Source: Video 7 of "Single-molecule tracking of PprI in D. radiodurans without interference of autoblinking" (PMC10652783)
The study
The authors image single molecules of the DNA repair protein PprI in living Deinococcus radiodurans bacteria. Unlabelled cells of this species can also give spontaneous fluorescent spots ("autoblinking"), so the authors compare tags, strains and imaging media.

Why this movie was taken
It shows the strain whose own PprI is tagged with the photoactivatable protein PAmCherry, for comparison with a PprI-mMaple3 strain and with untagged cells. Cells were started in rich TGY medium, then grown and imaged in minimal medium on an agarose pad. Strong 561 nm light pre-bleached existing signal; during recording, weak 405 nm light activates tags and low-power 561 nm light excites them. One greyscale fluorescence channel, near-TIRF (HILO) illumination, one field with several cells. A bright spot may be an activated PprI-PAmCherry molecule or autoblinking. 300 frames, 0.01746 s each, about 5 s in all; 160 nm per pixel; scale bar 5 µm.

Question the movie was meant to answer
What do the fluorescent spots look like with PAmCherry as the tag, in brightness against background, number, duration and position?

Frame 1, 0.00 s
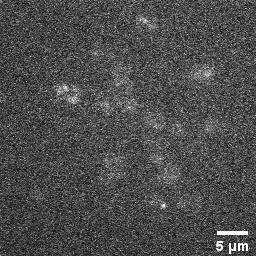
The cells are *Deinococcus radiodurans*, radiation-resistant cocci that typically stay joined as pairs or tetrads. From other work, PprI is a metalloprotease that, after DNA damage, cleaves the repressor DdrO and so releases DNA repair genes. No damaging treatment is described here, so any PprI seen is probably at its resting level, although the 405 nm light could itself be a mild stress. Each PprI carries PAmCherry, which stays dark until 405 nm light activates it, then emits under 561 nm until it bleaches. A slow or bound molecule should give a compact spot during one 17 ms exposure, whereas a freely diffusing one smears through the cytoplasm. The cells' own autoblinking can also make spots, so the test is whether tagged PprI stands out.

At the start, most cells are nearly dark: about a dozen show only as faint hazes a few micrometres across, fitting single cocci or small clusters. Three groups glow more strongly and unevenly, probably from residual autofluorescence, blurred activated molecules, or both. The clearest compact emitter sits at one end of a dim cell near the lower edge of the group, the left of two neighbouring lower cells. It could be an activated PprI-PAmCherry or an autoblink; one frame cannot tell which, nor whether it moves.

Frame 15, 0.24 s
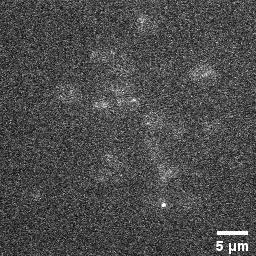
The compact emitter at the end of the left lower cell is held in place. It is lit in every exposure for the first quarter of a second and scatters by only about 0.1 to 0.2 µm, though it dims for a single exposure at 0.03 s. A freely diffusing protein the size of PprI-PAmCherry would probably wander across much of a coccus in that time, so this is not free cytoplasmic PprI. It could be a tagged molecule bound to DNA or another large structure, or an autoblinking source fixed in or on the cell. Its slightly uneven brightness fits blinking or focus changes and does not separate these.

Elsewhere the cells keep a diffuse, grainy glow whose bright patches keep shifting. The patches partly carry over from one exposure to the next, which the empty background never does, so they are more than camera noise. Fast-moving activated PprI blurred within each exposure could do this, as could many weak autoblinks on the envelope. A small spot in a central cell at 0.24 s is too new and weak to class. So far, tagged PprI does not clearly stand out.

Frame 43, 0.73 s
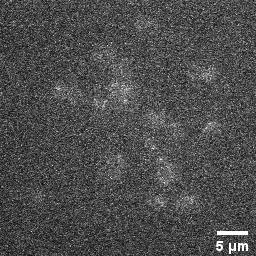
The long-lived emitter at the end of the left lower cell switches off abruptly. It is lit in every exposure from the start to 0.51 s, is half as bright at 0.52 s and gone by 0.54 s, as expected when one fluorophore bleaches or enters a dark state. Before that it creeps about half a micrometre into the cell, far slower than free protein, and its spot broadens slightly at the end, so its anchor may be loosening or itself moving. A spot at 0.58 s lies about 0.8 µm away after two dark exposures and lasts one exposure, so it is probably another emitter. A sudden loss suits both PAmCherry and a single autoblinking molecule.

Other bright emitters are much briefer. The leftmost cell shows a sharp spot at 0.31 s that fades within about two exposures. The outer coccus on the inner side of the upper right pair shows one at 0.70 s that recurs in the same place to 0.75 s, with haze between, probably a blinking or repeatedly occupied site. The central spot from 0.24 s is gone by 0.33 s, and the right-hand cell gains a compact patch at 0.49 s that is a broader arc by 0.73 s. No spot is yet clearly PprI.

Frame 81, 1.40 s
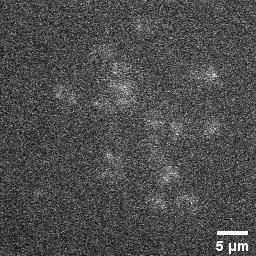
The left lower cell relights at the site where its first emitter went dark. A compact spot is on from 0.82 to 0.91 s, six exposures, within about 0.3 µm of the earlier one, and only haze remains by 0.96 s. The dark gap of about 0.3 s fits one molecule returning from a dark state, a second molecule bound at the same site, or a fixed autoblinking source. A single site used twice makes chance overlap less likely than separate random activations would.

The cell between the central chain and the right-hand cell alternates between haze and spots. Its glow gathers into a patch around 1.17 to 1.29 s, and sharp one-exposure spots appear at nearly the same place at 1.22 and 1.33 s before it is diffuse again at 1.40 s. That is probably mobile PprI-PAmCherry that briefly pauses, or several emitters, though autofluorescent sources remain possible. In the upper chain, a loosely held spot recurs from 1.22 s onward.

The arc in the right-hand cell at 0.73 s did not persist, so it was probably not a stable structure. Most spots remain few, short-lived and weak against background, and still cannot be assigned to PprI.

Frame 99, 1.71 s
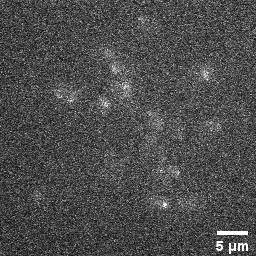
The left lower cell lights its favoured end site again, and this time holds it. At 1.50 s two spots are on together there, one at the old site and one about 1.1 µm farther into the cell; from 1.52 s only the end spot remains, and it is lit in every exposure to 1.71 s within about 0.2 µm. Because both were lit at once, the held spot is a separate emitter rather than one molecule that moved and stopped. It lies within about 0.2 µm of the spot at 0.00 s. Such confinement fits PprI-PAmCherry bound to DNA or another large structure, or a fixed autoblinking source, and the repeated use points to the site as much as to one molecule.

Other cells show passing concentrations. In the outer coccus of the upper right pair, a spot stays within about 0.6 µm from 1.40 to 1.54 s before spreading. The cell between the central chain and the right-hand cell has a small spot at 1.50 s and another at 1.55 s, and is almost dark by 1.71 s. The chain's patches sharpen at 1.61 s without lasting, probably mobile tagged molecules or fluctuating autofluorescence. Confinement alone still cannot identify PprI.

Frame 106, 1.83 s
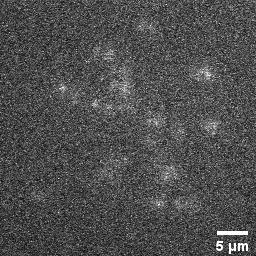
The held emitter in the left lower cell switches off abruptly. It stays bright through 1.78 s, but in the very next exposure, at 1.80 s, only haze remains. So it was lit for about 0.3 s from 1.50 s, and the sudden loss fits one fluorophore bleaching or entering a dark state. In its last few exposures, from about 1.73 s, it shifts roughly 0.4 µm into the cell and its spot broadens, much as the first emitter did before it vanished. That could be a bound PprI-PAmCherry starting to come loose, a moving anchor, or a second weak emitter overlapping it; a single autoblinking emitter would stop the same way. A weak patch at 1.83 s lies about 0.8 µm farther into the cell.

In the leftmost cell of the upper group, a weak spot returns near one place at 1.73, 1.78, 1.80 and 1.83 s, possibly a dim held emitter that blinks. The cell beside it, next to the chain, loses its patch by 1.73 s and shows a faint spot at its near side at 1.82 and 1.83 s. The chain's sharp spot at 1.80 s is gone by the next sampled frame, too brief to classify.

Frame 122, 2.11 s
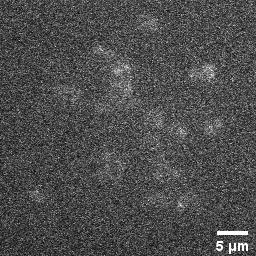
Fluorescence in several cells keeps switching between a compact spot and a cell-wide haze within a few exposures, so most emitters here are either mobile or very brief. In the cell just beyond the lower end of the central chain, a sharp spot at 1.97 s blurs over the next three exposures and is haze by 2.04 s, a patch re-forms around 2.08 to 2.10 s, and haze returns by 2.11 s. The upper chain shows a bright spot at 2.06 s that spreads by the next exposure, and the upper right pair shows one at 2.06 s that has spread by 2.11 s. PprI-PAmCherry that pauses, then diffuses, could do this, but so could defocus, fresh activations or autoblinking.

The leftmost cell's spot recurs near the same place from 1.83 to 2.01 s, then a brighter one appears at 2.08 s up to a micrometre toward the cell's middle and dissolves by 2.11 s. That suggests a dim, loosely held emitter followed by movement or a second emitter. The end site of the left lower cell flickers weakly at 1.90 and 1.94 s, so the bright emitter's loss did not quite silence the site. Its right partner has a new compact spot at 2.11 s, still too brief to assign to PprI.

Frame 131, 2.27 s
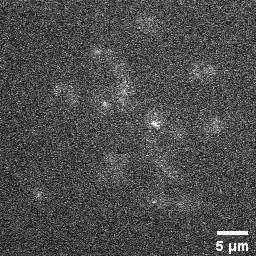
Emitters in several cells look intermittently confined rather than firmly held. In the cell just beyond the lower end of the central chain, the glow becomes a patch by 2.13 s and then flashes a bright spot for one exposure at 2.18 s. By 2.23 s a spot lies about 1 µm from there, and at 2.25 s two spots are lit together near the two places, leaving the bright one at 2.27 s close to the 2.18 s position. Two emitters, or one site reused beside another emitter, explain this better than a single molecule moving back and forth. They could be PprI-PAmCherry molecules that pause, or autoblinks.

Two other cells suggest longer retention. At the upper end of the chain, a weak spot stays within about 0.3 µm from 2.16 to 2.27 s, slower than free protein should be. In the cell left of the chain's lower end, a spot at 2.20 s blurs by 2.23 s and returns at nearly the same place at 2.27 s, fitting one blinking emitter or a repeatedly occupied site.

The right lower cell's spot at 2.11 s was not stable: it is gone by 2.13 s, and one at 2.16 s sits over half a micrometre away. None of this separates PprI from autoblinking.

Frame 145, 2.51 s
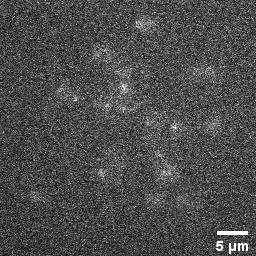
The strongest emitter of the last interval, in the cell just beyond the chain's lower end, is held briefly and then lost. It keeps to nearly the same place through 2.27, 2.30 and 2.32 s, is only haze at 2.34 s, and returns at 2.36 s. At 2.37 s the glow is stretched into two adjoining spots about 0.6 µm or more apart; a weaker spot remains at 2.39 s and only haze by 2.43 s. A blinking PprI-PAmCherry that came loose and then diffused or bleached would fit, but two neighbouring emitters fit the two spots at least as well, and either could be an autoblink.

The neighbouring cell, toward the right-hand cell, becomes more active. Its compact spots at 2.39, 2.48 and 2.51 s shift by about 0.6 to 1.3 µm, with diffuse glow at 2.43 s, suggesting mobile tagged molecules or separate activations. The topmost cell flashes a bright spot at 2.48 s that is weak one exposure later. In the upper right pair, a weak patch recurs near one place from 2.36 to 2.48 s, then spreads by 2.51 s. Such blinking or repeated occupancy still does not identify PprI.

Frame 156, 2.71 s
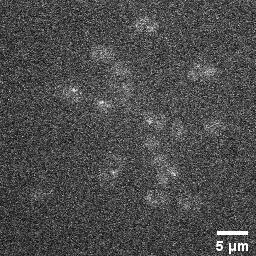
Retention recurs at a few places while other emitters come and go within about 0.03 to 0.04 s. In the cell just beyond the chain's lower end, a spot stays within about 0.5 µm from 2.64 to 2.71 s, near where a weaker one lay at 2.51 s before only haze remained. In the cell left of the chain's lower end, haze sharpens by 2.64 s and stays within about 0.8 µm to 2.71 s. Both are probably loosely confined PprI-PAmCherry or repeatedly occupied sites, but blinking autofluorescent sources could look alike.

The left of the paired lower cells shows two bright spots about 1.4 µm apart at 2.64 s, with only haze by the next exposure. Two emitters were therefore on at once, so one molecule jumping cannot explain every pair of positions. The topmost cell flashes bright at 2.53 and 2.67 s, at places about 1.5 µm apart and each for about one exposure, again probably separate activations or one fast molecule caught twice. The leftmost cell's spots lie up to 1.3 µm apart, weakening the earlier idea of one held emitter there. PprI still does not separate from autoblinking.

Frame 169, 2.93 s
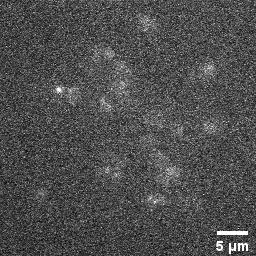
Two pairs of cocci now show more than one emitter at once. The leftmost cell is a joined pair. In its inner coccus a spot recurs within about 0.5 µm at 2.71, 2.76, 2.83 and 2.90 s, with haze between, fitting a blinking, loosely held molecule or a reused site. At 2.90 s a brighter spot joins it about 2.3 µm away, in the outer coccus; one exposure later a bright spot sits about 1.4 µm from that position, in the same coccus, and it sharpens by 2.93 s. One molecule could cover that distance only by moving fast between two pauses, so separate emitters are as likely.

The left lower cell becomes active at its outer end, away from its right-hand neighbour. From about 2.83 s a modest spot stays in one place there through 2.93 s, while a second spot about 0.9 µm farther in flickers at 2.79, 2.85 and 2.92 s. The outer spot is dimmer than the earlier ones at the opposite end but does not wander, so it could be bound PprI-PAmCherry or a fixed autoblinking source.

In the cell left of the chain's lower end, a spot drifts about 1 µm by 2.83 s and is haze by 2.86 s, suggesting slowed movement. The spot just beyond that end is lost by 2.78 s.

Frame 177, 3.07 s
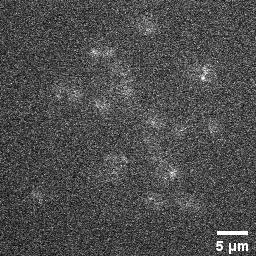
The outer end of the left lower cell gives the best retention of this interval. Its spot, lit since about 2.83 s, keeps returning in the same place through 3.07 s, dimming at times but straying by no more than about 0.2 µm. Free protein would not stay so confined, so this is a bound PprI-PAmCherry, a reused site, or a fixed autoblinking source. Occasional glow in the middle of the same cell is probably another emitter.

The bright spot in the outer coccus of the leftmost pair does the opposite. It shifts inward by about 0.3 µm at 2.95 s and 0.7 µm more at 2.97 s, where it looks like a streak, and is lost by 2.99 s. That probably shows a molecule coming loose and moving, although a second spot lit in the inner coccus at 2.95 s means that overlap of emitters cannot be excluded.

In a cell in the lower part of the group, just above the lowest pair, a mobile glow stays centred within about 0.8 µm and tightens to a spot by 3.06 s. Beyond the chain's lower end, a weak spot recurs within about 0.5 µm from 3.00 to 3.07 s.

In the upper right pair, a bright spot appears at 3.07 s over 1 µm from the patch seen one exposure earlier, probably a fresh activation. Autoblinking could still explain all of these.

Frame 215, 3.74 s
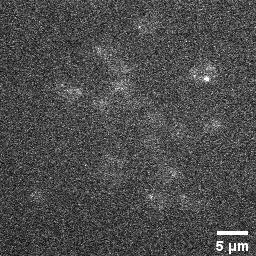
Two cells now hold emitters in place for most of a second. In the upper right pair, the spot that appeared at 3.07 s is lit in every exposure to 3.74 s, jittering within about 0.8 µm and ending as bright as any spot in the movie so far. In the left lower cell, the dimmer spot at the outer end is found in nearly every exposure up to 3.74 s, fading somewhat after 3.6 s; it has been held for about 0.9 s and is the more tightly confined of the two. Free protein should roam the whole coccus in that time, so these fit PprI-PAmCherry bound to DNA or another large structure, sites occupied by successive molecules, or fixed autoblinking sources. In other work a few immobile autoblinks lasted over a second, but most detached far sooner (PMC6145920).

In the topmost cell, a spot keeps near one place from 3.16 to 3.35 s, moves about 0.8 µm by 3.42 to 3.44 s and is gone by 3.46 s, suggesting loose confinement and release. Beyond the chain's lower end, haze tightens into a spot at 3.30 to 3.40 s, spreads, re-forms nearby by 3.54 to 3.63 s and fades by 3.74 s, suggesting mobile or successive emitters. A weak second spot in the upper right pair at 3.74 s, about 2 µm from the held one, is probably separate. Persistence alone still cannot identify PprI.

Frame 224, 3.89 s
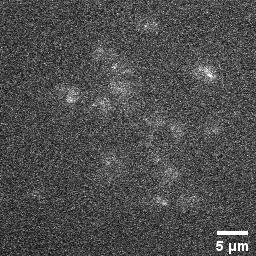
The long-held emitter in the upper right pair shifts to a new resting place and is held again. Between 3.74 and 3.81 s the brightest point moves about 0.8 µm toward the middle of the outer coccus, and from 3.81 to 3.89 s it stays there within about 0.3 µm, looking more like a streak at 3.89 s. The old place darkens as the new one brightens, as expected of a PprI-PAmCherry that slides or detaches and rebinds within a restricted region. A second emitter lighting up as the first goes dark would look similar. The shift speaks against a rigidly fixed autoblinking source. The weak second spot in the pair's other coccus is lost by 3.77 s, but a patch is back near the same place by 3.86 s.

In the left lower cell, the long-held spot at the outer end goes dark just after 3.74 s. Another, about 2.3 µm away, lights from 3.84 to 3.89 s at the opposite end, close to the site that was lit at the start of the movie, so that end appears to be reused. In the leftmost cell, a bright patch at 3.77 to 3.79 s falls to haze, then returns within about 1 µm at 3.88 to 3.89 s. Blinking autofluorescent sources could do the same, so PprI remains unidentified.

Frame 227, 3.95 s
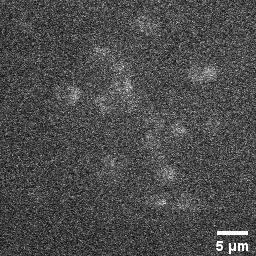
The upper right cell loses its long-retained emitter as a compact spot, though the cell does not go dark. The spot keeps to within about 0.3 µm from 3.89 to 3.93 s, already blurrier by the last, and at 3.95 s only a two-lobed haze remains. A PprI-PAmCherry released from its site and now diffusing would fit this, but so would bleaching or a dark state that unmasks the cell's other fluorescence. One diffuse exposure cannot show that the loss is permanent, since this emitter has dimmed before.

The left lower cell shows recurrence: its spot is weak at 3.91 s, haze at 3.93 s and back within about 0.4 µm at 3.95 s, suggesting a blinking emitter or a reused site. The leftmost cell keeps a patch within about 1 µm, consistent with loose confinement. A compact spot in the chain at 3.91 s spreads by the next exposure, so it was mobile or very brief. Autoblinking could still produce all of these patterns.

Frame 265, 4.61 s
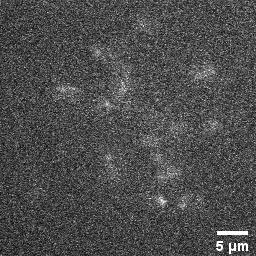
Emitters keep returning to a few places, but none stays compact throughout. The upper right cell is a joined pair, and at 4.02 s both cocci hold a bright spot at once, about 3 µm apart, so separate emitters are active. The outer one fades after 4.05 s. The inner one lies within about 0.8 µm at 4.10 to 4.17 s, has moved toward the septum by 4.19 s, and recurs there weakly to 4.45 s; both are diffuse by 4.50 s.

The left lower cell flashes its old end site at 4.56 s, as bright as the first emitter of the movie but for one exposure; after a dark exposure a spot shifts slightly inward at 4.59 to 4.61 s. That site has now lit several times, which favours a lasting feature of the cell over chance. In the inner coccus of the leftmost pair, a spot recurs within about 0.6 µm from 4.16 to 4.35 s, and the outer coccus takes over at 4.42 to 4.49 s.

The isolated group below the chain shows a flickering spot from about 4.03 s that fades by 4.38 s, is bright again at 4.45 s and returns at 4.56 s within about 0.5 µm. PprI-PAmCherry rebinding favoured sites would fit, but blinking autofluorescent sources would too.

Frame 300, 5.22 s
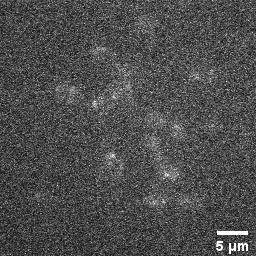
Recurrence at a few sites continues to the end of the recording. In the isolated group below the chain, a spot weak at 4.61 s brightens at 4.71 s and flickers within about 0.6 µm through 5.01 s, dissolves into haze at 5.12 s, then returns by 5.22 s. A PprI-PAmCherry that blinks or rebinds, successive molecules at one site, or a recurring autoblink would all fit.

The left lower cell's emitter is brightest at 4.71 s near the cell's middle and keeps flickering within about half a micrometre to 4.98 s, broad in some exposures and sharp in others. At 5.01 s a weaker spot reappears about 1.6 µm away, at the outer end where one was held for about 0.9 s until 3.74 s, so that site too is reused. Other emitters are brief: the leftmost pair shows one of the movie's brightest spots at 4.75 s for a single exposure and another at 5.06 s. In the cell left of the chain's lower end, a spot stays within about 0.8 µm from 5.13 to 5.22 s.

Cell-wide glow persists to the end without a steady decline, so activation may keep replacing bleached tags, or autofluorescence dominates. Within this movie alone, PprI-PAmCherry never separates clearly from autoblinking; that needs the untagged cells.

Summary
PprI is a DNA repair protease of *Deinococcus radiodurans*. Each copy here carries PAmCherry, which stays dark until 405 nm light activates it. A bound molecule should give a compact spot, while a freely moving one blurs across the coccus. Over about 5 s, cells kept a flickering cell-wide glow from which a few spots emerged, usually for one to a few exposures.

Four emitters were held far longer. At the inner end of the left lower cell a spot was lit in every exposure from 0.00 to 0.51 s and switched off within two exposures. The same site, within about 0.3 µm, relit at 0.82–0.91 s and again at 1.50–1.78 s, when it went dark in a single exposure. The other end of that cell held a dimmer spot for about 0.9 s (2.83–3.74 s). The upper right pair held the most striking one, lit without a break from 3.07 to 3.74 s; the glow then stepped about 0.8 µm and stayed at the new place to 3.93 s.

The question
Largely answered for appearance, but single spots cannot be assigned to PprI.
- Brightness: most spots barely exceed the haze; those at 0.00, 1.71, 2.93, 3.74, 4.56 and 4.75 s are the clear exceptions. Relative to background noise, the brightest PprI-mMaple3 spots in the same medium stand out about twice as strongly.
- Number: about one clear spot per exposure in the whole field, occasionally two in one cell (2.64 and 4.02 s). Per cell area, clear spot detections are roughly eight times those in the untagged cells' movie in minimal medium and about a quarter of those with mMaple3.
- Duration: most last one exposure; the held ones last about 0.3, 0.5, 0.85 and 0.9 s. In the untagged movie the longest spot lasted about 0.12 s.
- Position: spots lie within the cell outline, and several sites recur.

So many of the spots, and the held ones in particular, are probably tagged PprI, yet contrast is poor (2.51 and 5.22 s). Only one field per strain was compared, and each movie has its own contrast scaling.

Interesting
1. The left lower cell lit one site three times for at least 0.1 s each (0.00–0.51, 0.82–0.91 and 1.50–1.78 s), with a flash at 4.56 s. It could be one PAmCherry with dark states, a PprI binding site or an autoblinking hotspot. In other work a few immobile autoblinks stay over 1 s, but most detach at about 18 per second (PMC6145920), so a tagged molecule seems likelier here. What PprI would bind is open: PprI binds single-stranded DNA (PMC10904395), while binding to the promoters it controls was not found (PMC5552922). Test: repeat with 405 nm off, since autoblinking does not depend on it, and with a DNA-damaging dose.

2. The held spots lie about 0.5 to 0.7 µm inside the blurred cell outline, and the later resting place in the upper right pair about 1.1 µm inside. In other work autoblinking comes from the envelope and almost never from the cytoplasm (PMC6145920). A flat projection cannot exclude envelope above or below the focus, so position is not decisive. Test: add membrane and nucleoid stains and map the spots in three dimensions.

3. The cell-wide glow does not fade over 5 s, and it flickers: its patches carry over between exposures much more than in the untagged cells. Steady autofluorescence plus camera noise would not do that, so part of the glow is probably mobile, continually activated PprI-PAmCherry. How large a part is a guess. Test: shorter exposures, which should sharpen moving molecules into spots.

